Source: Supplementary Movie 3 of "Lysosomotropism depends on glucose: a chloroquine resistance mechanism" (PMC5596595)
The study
The authors treat cultured 4T1 mouse metastatic breast cancer cells with the lysosome-targeting drug chloroquine (CQ, 25 µM), alone or combined with nutrient starvation, and test how the cells respond.

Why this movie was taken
It is one of eight live-imaging movies, apparently covering four media (full nutrient; serum-free; serum- and glucose-free; serum- and amino-acid-free), each with or without CQ. The legend file is not available, so the exact condition here is unsure; from the numbering it is probably a starvation medium without CQ (serum-free, or serum- and glucose-free). Cells were in treatment medium for 24 h, then changed to full-nutrient, drug-free medium and followed for about another 24 h. Single panel, greyscale label-free images from an Incucyte Zoom, no fluorescent marker. Images hourly; printed clock runs from day 0, 0:00 to day 1, 23:00 (47 h). Scale bar 300 µm.

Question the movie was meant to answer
How do the shape, number and area covered by 4T1 cells behave during the 24 h treatment and after the medium is replaced?

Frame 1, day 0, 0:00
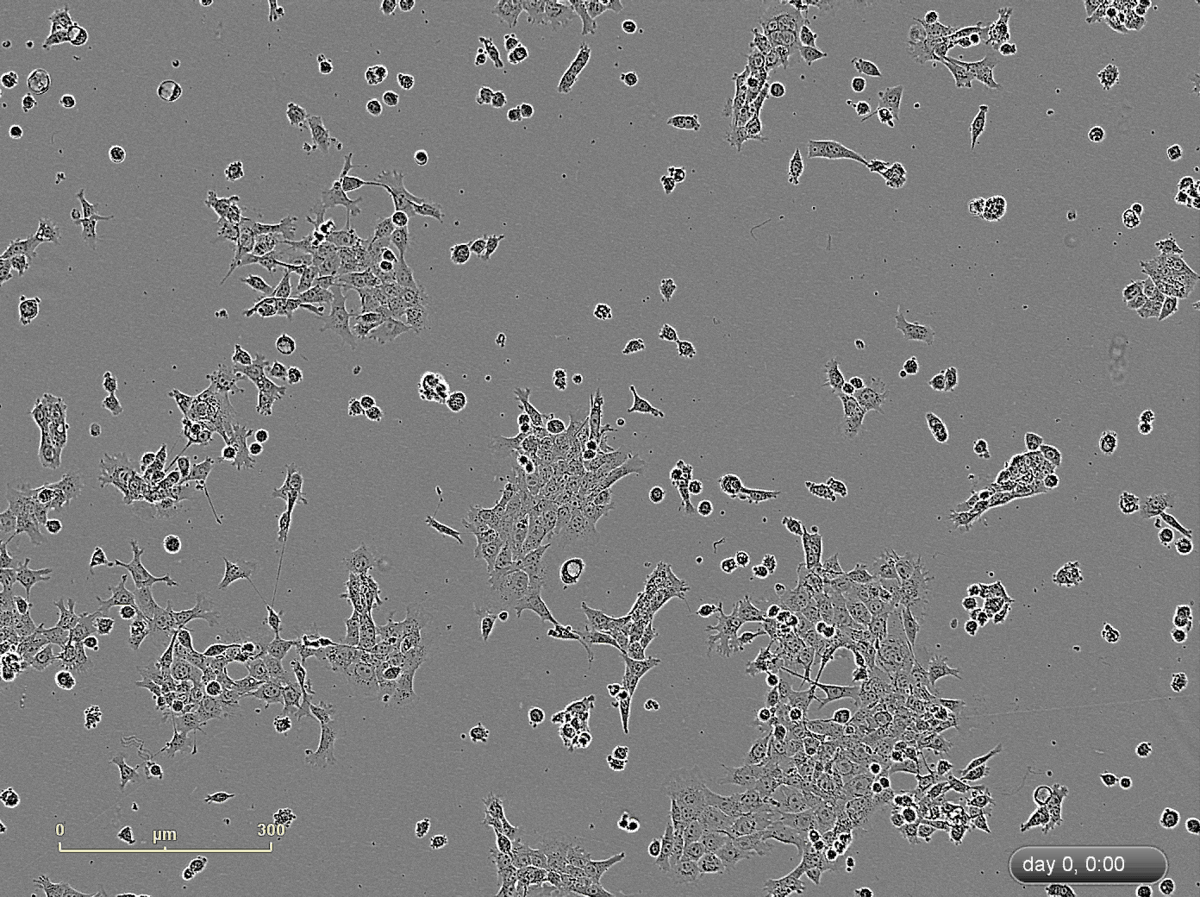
4T1 cells are mouse mammary carcinoma cells that keep an epithelial habit: they attach through integrins, spread by actin-driven protrusion, and stick to neighbours as cohesive islands that enlarge by division and by migration at their edges. Growth normally draws on serum growth factors, glucose and amino acids. When these fall, cells typically lower mTORC1 signalling and recycle their own contents through autophagy and lysosomes, the step chloroquine blocks. The treatment is not labelled: it may be a starvation medium or chloroquine in nutrient-containing medium, followed by full, drug-free medium at about 24 h. The movie asks whether cells hold on, die or regrow. Chloroquine, a weak base trapped in acid lysosomes, would be expected to swell them into visible vesicles, as in other cells [PMC3125200].

At the start the population is sparse and mixed, covering about 29% of the substrate. In the larger islands cells lie flat and closely apposed, with visible nuclei and spiky or fan-like margins, so adhesion and cytoskeleton are working there. A few cells bridge gaps with long, thin processes. Between islands, many single cells and small clumps are round and bright-edged, meaning they are thick and poorly spread. They could be incompletely attached after seeding, in mitosis, or dying; mitosis alone is unlikely to explain so many, and one frame cannot separate the rest. Space does not yet limit growth. This is the baseline, too early to credit any shape to treatment.

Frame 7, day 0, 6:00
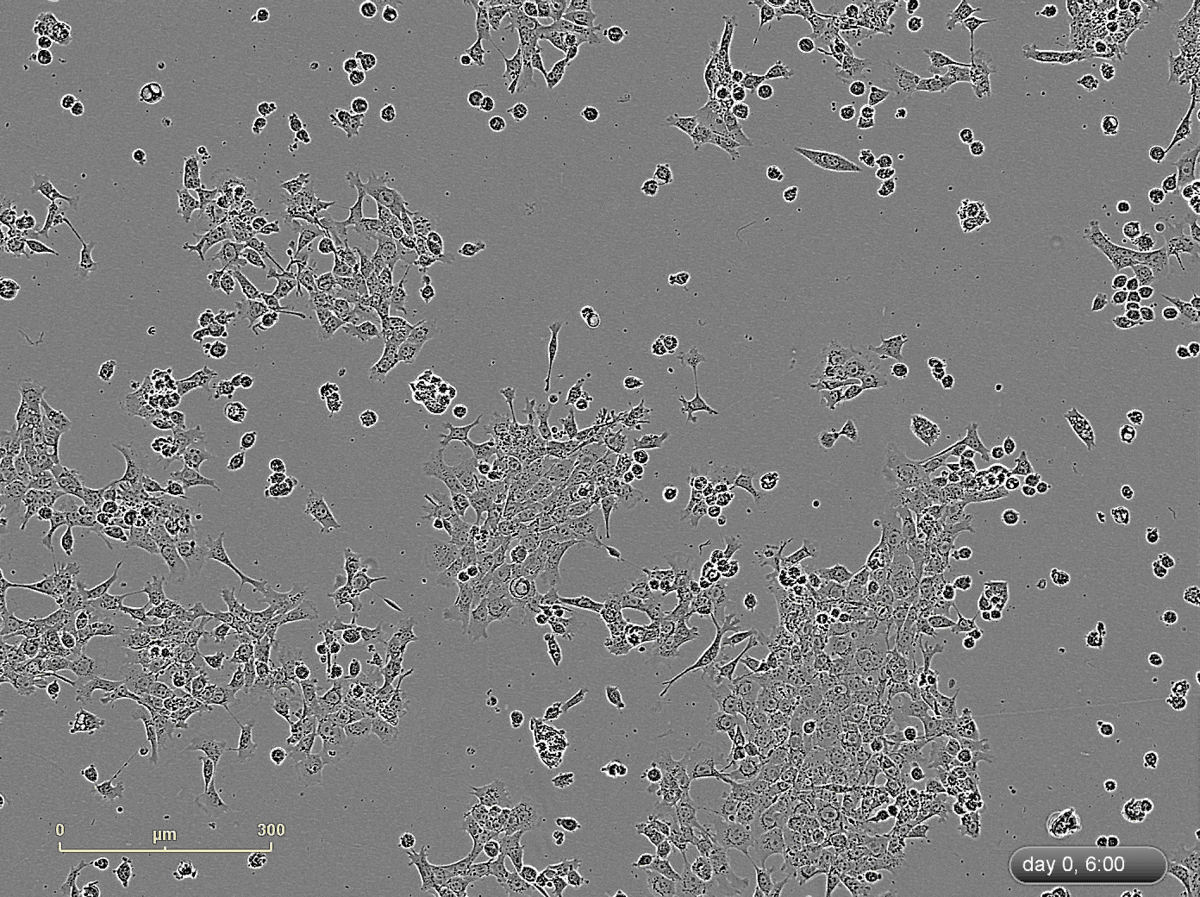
The 4T1 cells are still moving and building islands six hours into treatment, so they can still power actin protrusion and adhesion turnover. The large lower island pushes out fan-shaped and spiky margins, joins the neighbouring clump above its right side, and closes gaps within its own sheet. The small island beside it pulls into a compact cluster, then links to the central island by about 4 to 5 h; the smooth, inward-curving edges of these bridges suggest actomyosin tension. Covered area rises quickly, from about 29 to 40% of the substrate, mostly through spreading, migration and merging. Some divisions probably contribute, but cannot be counted reliably at hourly intervals.

Many isolated cells and clumps remain round, some almost in place. Such long persistence argues against mitosis for most of them and makes simple delayed attachment less likely, though weak adhesion or loss of viability remain possible. There is no widespread collapse. Either nutrients are still available or internal reserves and autophagy are supporting the spread cells; this movie cannot tell which.

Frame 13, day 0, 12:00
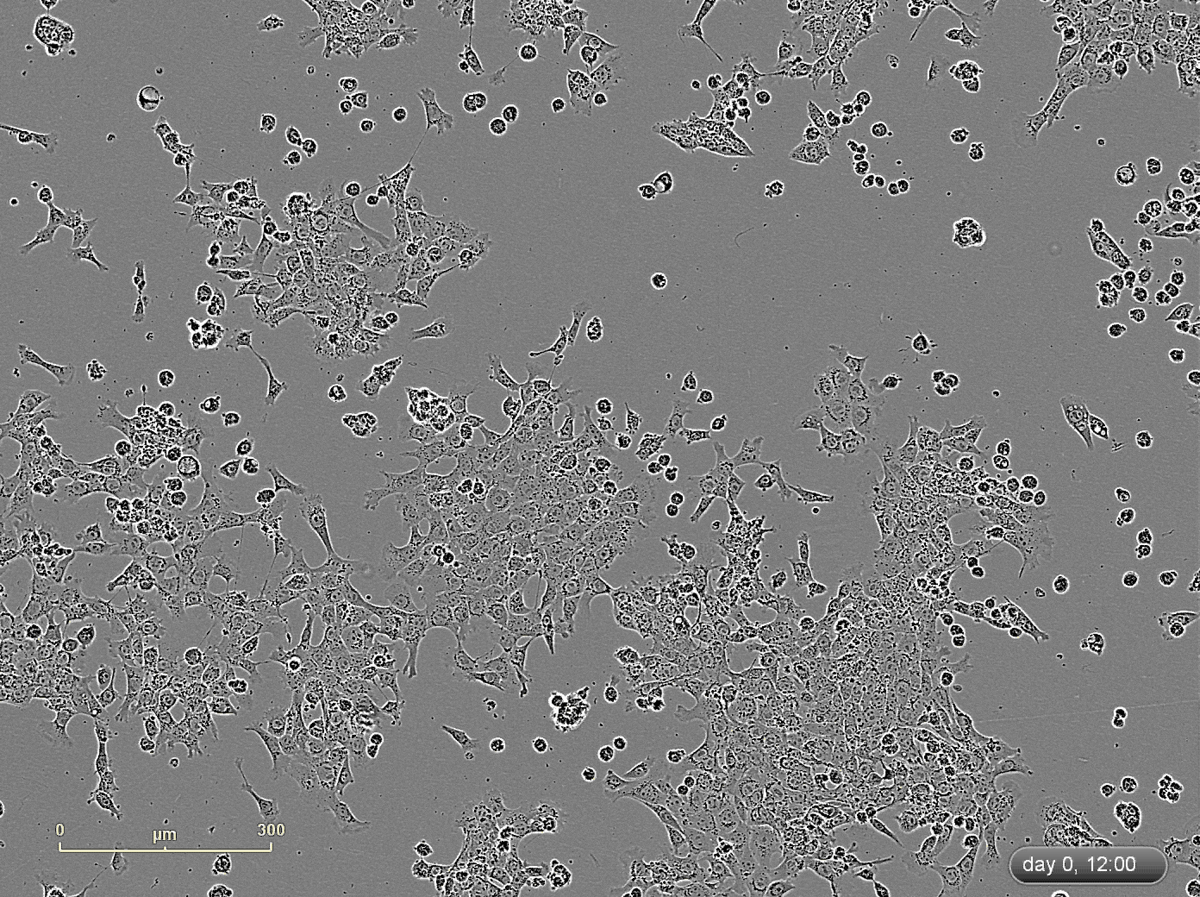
The 4T1 islands are fusing into a wider, branched sheet, so half a day of treatment has not stopped migration, adhesion or spreading. Leading cells from the left and central islands meet by thin processes at about 8 to 9 h, then more cells fill in around the link. The small clump between the central and right-hand islands stretches out, and its cells join a column growing up from the main sheet. Links are remodelled rather than fixed: holes open in the upper-left island and the right-hand sheet and later shrink or close, as expected when actomyosin pull competes with cell-cell adhesion and protrusion.

Inside the flat cells the cytoplasm is becoming more granular, with small dark bodies gathering around many nuclei. A companion culture of the same study that starts at similar cover and grows faster shows no such rise over these hours, so crowding alone is a poor explanation. Swollen lysosomes are a good guess: chloroquine produces vacuoles and dense bodies in other cells [PMC3125200], although autophagic vesicles or lipid droplets in stressed cells could look alike without a marker.

Covered area reaches almost half, and the islands hold more cells without visibly thinning, so division probably now contributes beside merging. This fits chloroquine in nutrient-containing medium, or only mild deprivation. Many rounded cells persist outside the sheets, with no wave of death.

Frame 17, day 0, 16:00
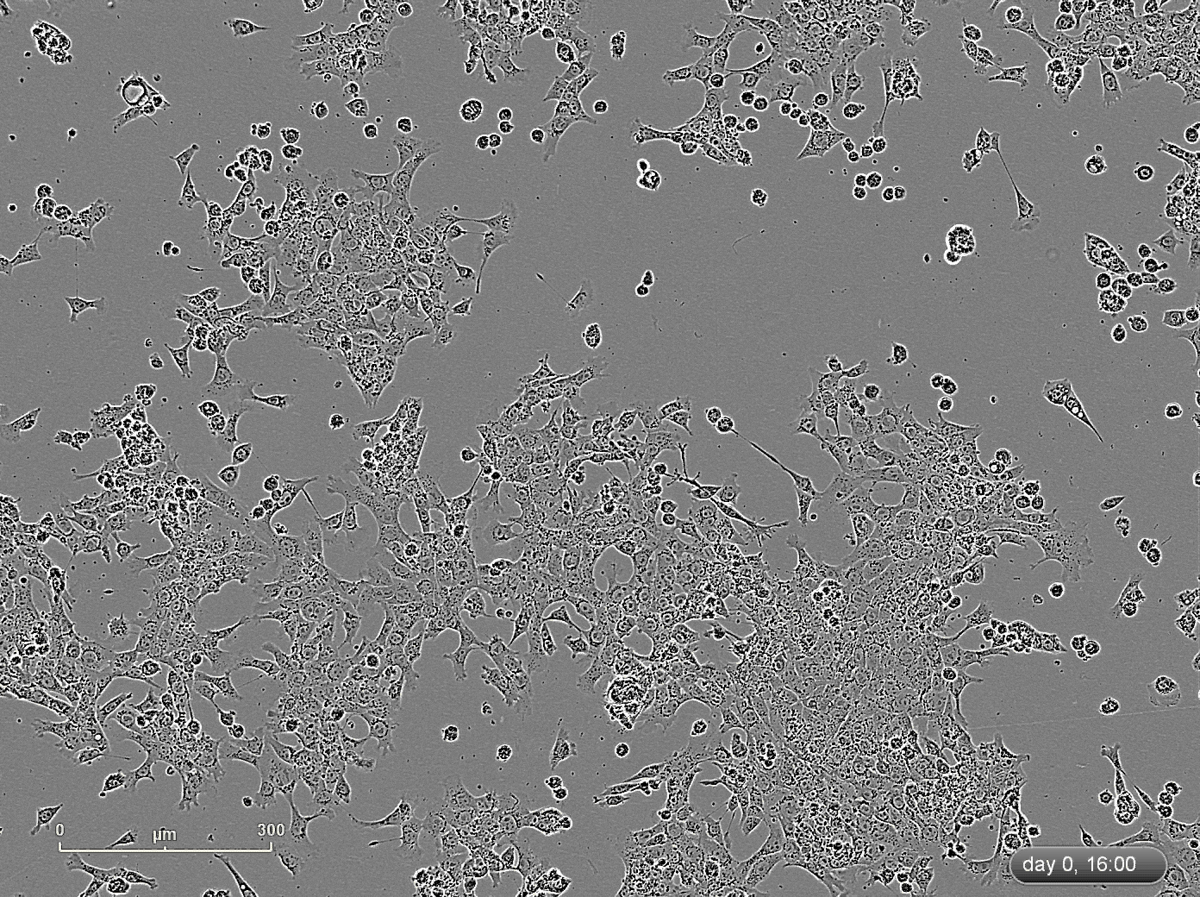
The 4T1 cells are closing the remaining gaps between islands: the central island and the right-hand sheet now meet along a broad front, and the small island above joins the right-hand column. Long cells still stretch across the notch left between them, probably pulling on both sides.

The rounded clump above the left edge of the central island is informative. It puts out a flat fringe at about 13 h, contacts the sheet below by 14 h, and by 16 h forms a column continuous with it. Its cells were therefore alive and able to adhere, so roundness alone should not be read as lost viability. Another clump comes to rest against the right-hand sheet, while many single cells stay round.

In the left sheet, holes open, enlarge and change shape within hours, with cells strung along smooth, curved margins, so tension probably still competes with spreading. Overall cover continues to grow with no wave of death, suggesting that this medium still supports energy-demanding motility and probably proliferation.

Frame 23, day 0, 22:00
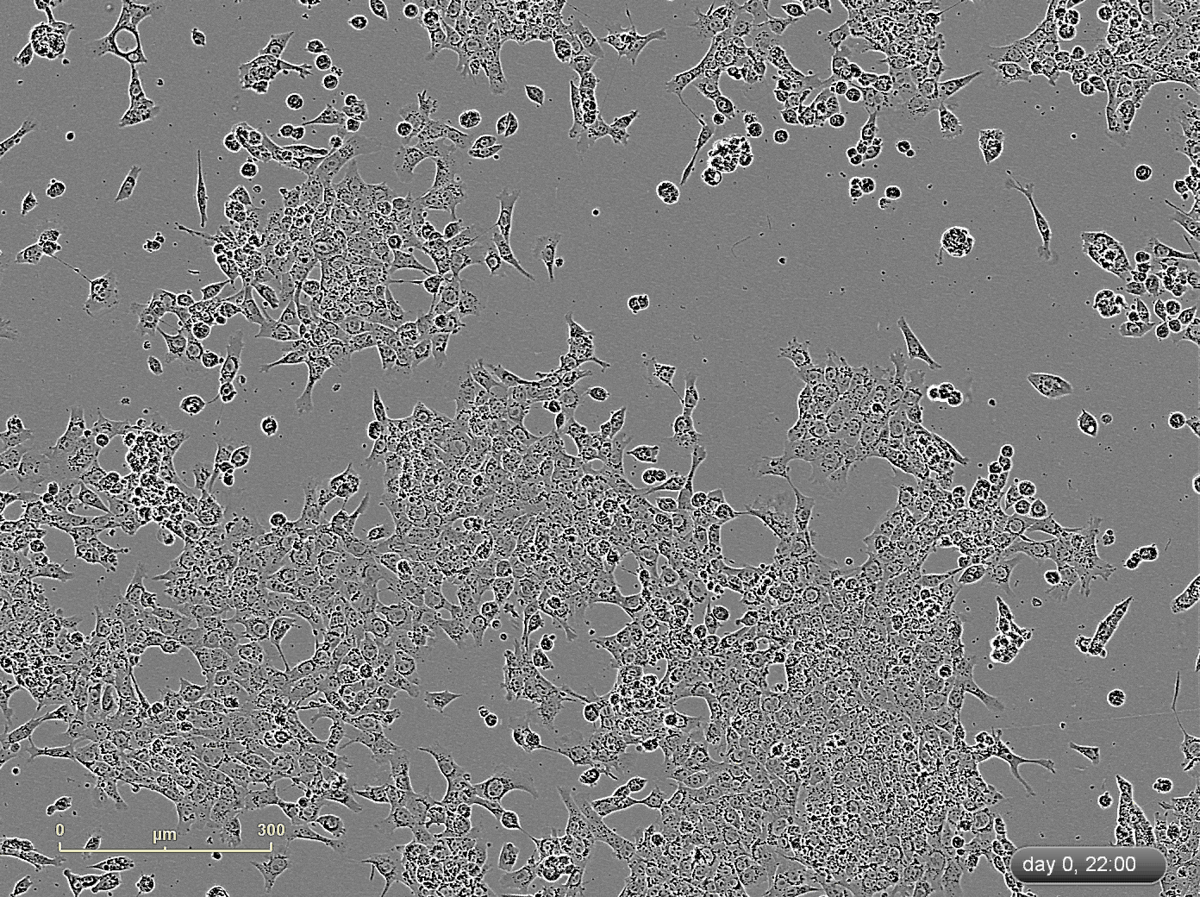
The 4T1 cells are still building a denser, more continuous sheet near the end of treatment, while their cytoplasm has become crowded with dark granules. Many flat cells now carry a coarse ring of them around the nucleus; the granules fill about 15% of the flat cytoplasm, from about 10% at the start. Lysosomes swollen by chloroquine would explain both the place and the slow build-up, but no lysosomal marker confirms it, and crowding adds some texture. The cells evidently carry this load without losing adhesion or motility.

The left, central and right-hand regions merge broadly, and the former bright column is absorbed into flat sheet. The lower right-hand sheet gains closely packed cells while covering more ground, so division probably adds to migration and merging, although cover now rises more slowly than in the first six hours.

Tension and protrusion still compete. A small hole at the base of the right-hand column widens from 17 to 19 h, its thin left wall parts by 20 h, and by 21 to 22 h elongated cells reach across the notch and re-form a bridge, enclosing a new rounded gap. Contractile pull probably breaks weak links, and motile cells replace them.

A clump below the upper-right island separates at about 19 h and rounds into a compact cluster by 21 h, so cells can also lose spread shape; stress or simple contraction could explain this. Such losses remain local.

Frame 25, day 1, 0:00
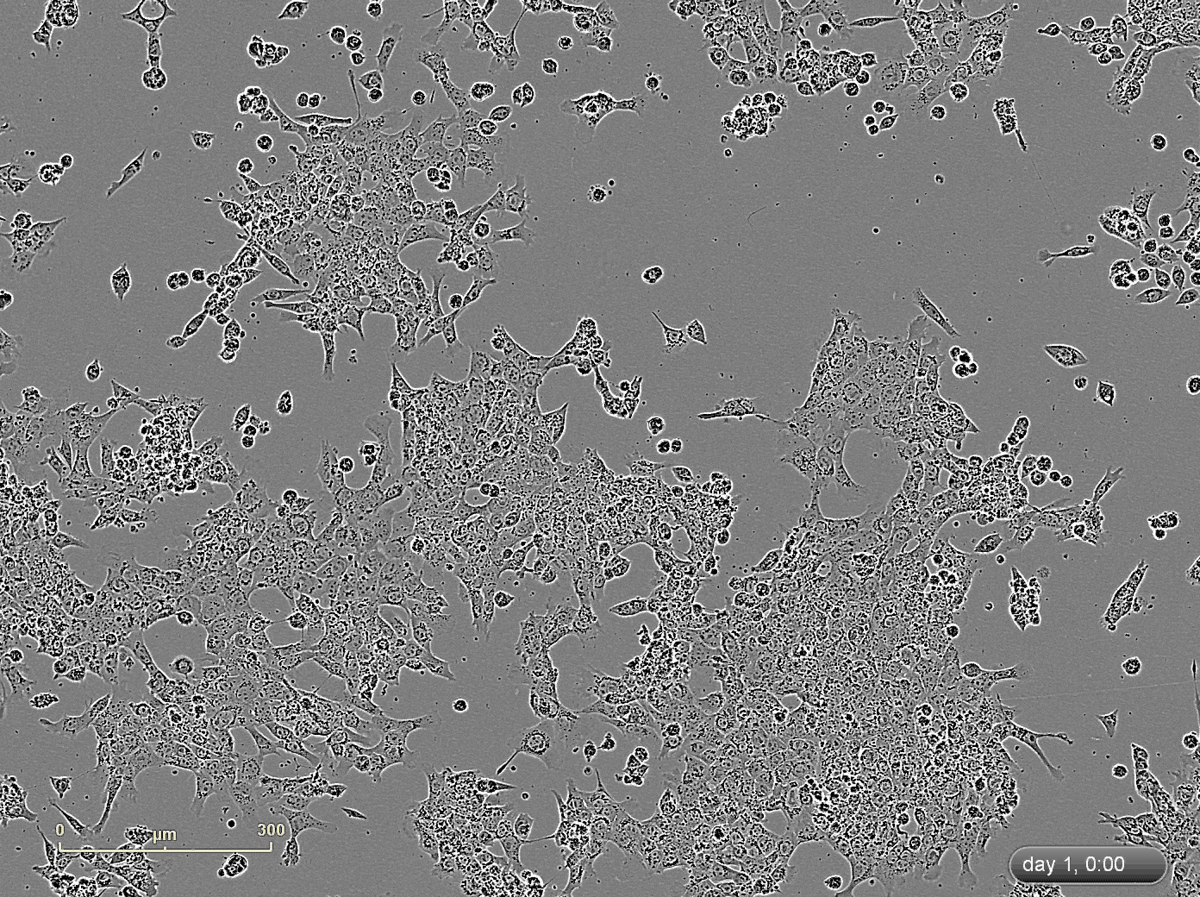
The 4T1 sheets pull inward, mostly in the last hour, interrupting their steady expansion: cover is unchanged at about 57% at 23:00, then falls to about 55%. The bridge over the rounded gap at the column's base has parted by 23:00. By 0:00 the central island has lost much of its broad link with the right-hand sheet, leaving a deep cleft edged with bright, thick cells. Margins of the upper and left sheets also gather in. Cells pulling on one another probably broke the junctions, because the bordering cells persist and no wave of death accompanies the break. At the same time, long cells under the column re-form a thin link to the sheet, so protrusion continues.

The medium change is due about now. A rounded clump in the bare area to the right disappears between 23:00 and 0:00, consistent with washing, and the shift of the whole field suggests plate handling. Two of three companion cultures also lose cover in this same hour, which favours handling as a trigger; the densest, fastest-growing one does not, so how well cells are anchored may matter. Fluid shear, cooling, or fresh serum acting through RhoA could each start the contraction. Because the first gap opened earlier, built-up tension probably contributed, and recovery cannot yet be judged.

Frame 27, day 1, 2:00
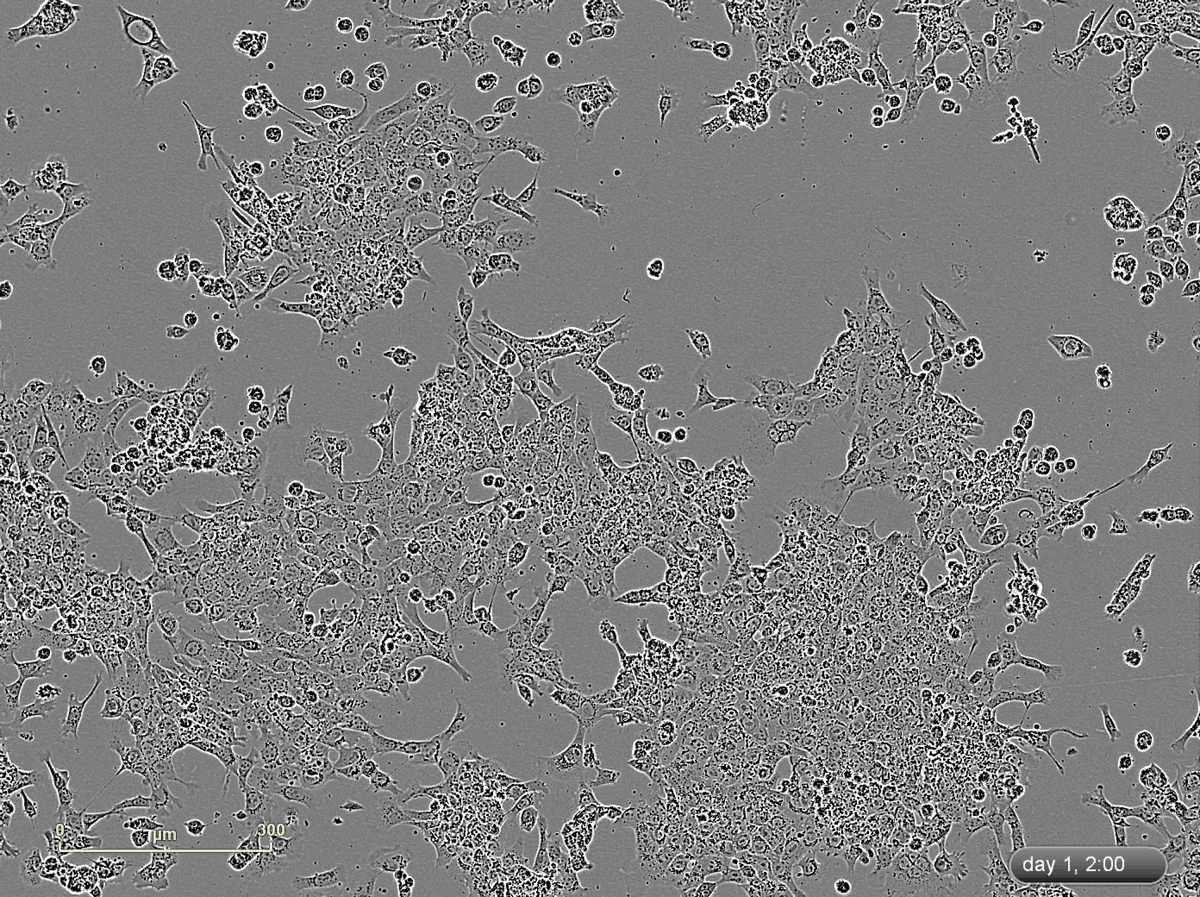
The 4T1 cells reverse much of the inward pull within two hours, so that contraction was brief and did little lasting harm to adhesion; covered area is already slightly above its earlier level. By 1:00 cells reach across the deep cleft between the central island and the right-hand sheet, and by 2:00 the two are broadly joined again around a small remaining hole. In the left sheet, rounded holes shrink or fill, and elongated cells bridge the gap below the bright clump. Refilling this fast must come mainly from spreading and migration, since division is too slow.

Relaxation is uneven. The thin link under the right-hand column parts by 1:00, and a few flat cells separate to its left by 2:00, while the upper island draws in its lower tips.

If fresh medium is now present, serum may be boosting Rac- and PI3K-driven protrusion, but recovery from handling would look the same. The dark cytoplasmic granules have not cleared, so if they are drug-swollen lysosomes, emptying them takes longer than this. These cells were already expanding, so this is not yet evidence of recovery from treatment.

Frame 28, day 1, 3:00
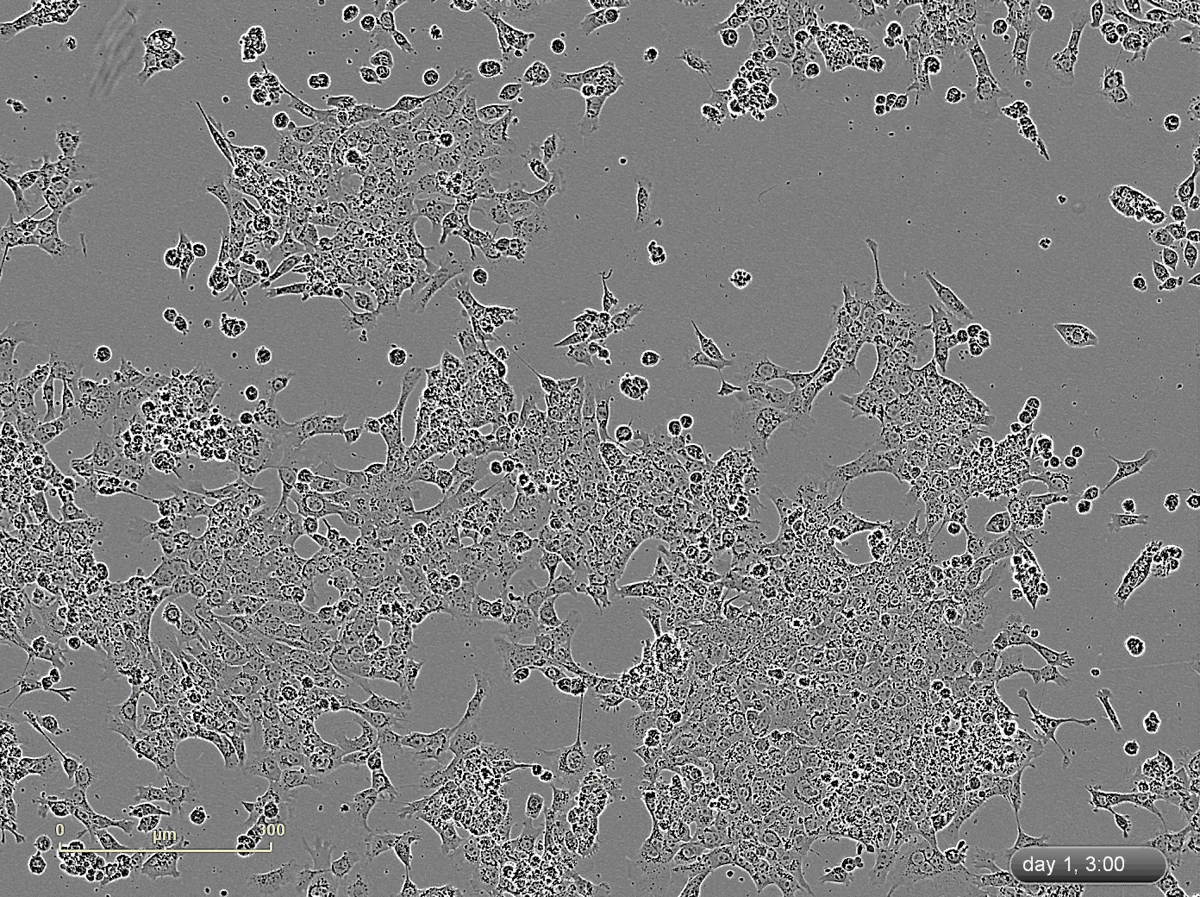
The 4T1 cells hold the main reconnection but keep breaking weaker links, so tension still acts where few cells share the load. The central and right-hand sheets stay broadly joined, and the small notch between them fills with cells. Nearby, a new hole opens in the right-hand sheet below the column, with a thick, rounded clump on its edge, suggesting that cells there pulled apart.

Elsewhere, the arm above the central island parts and its clump gathers into an isolated cluster. Below, a broad contact with the bottom island is drawn out to a thin tether. At the sheet's right edge, a long-tailed cell shortens and detaches. Actomyosin contraction probably outpaces adhesion at these narrow links; renewed motility in fresh medium could add to it. The freed cells mostly persist, so this looks like remodelling, with little net gain in cover and no sign yet of faster growth.

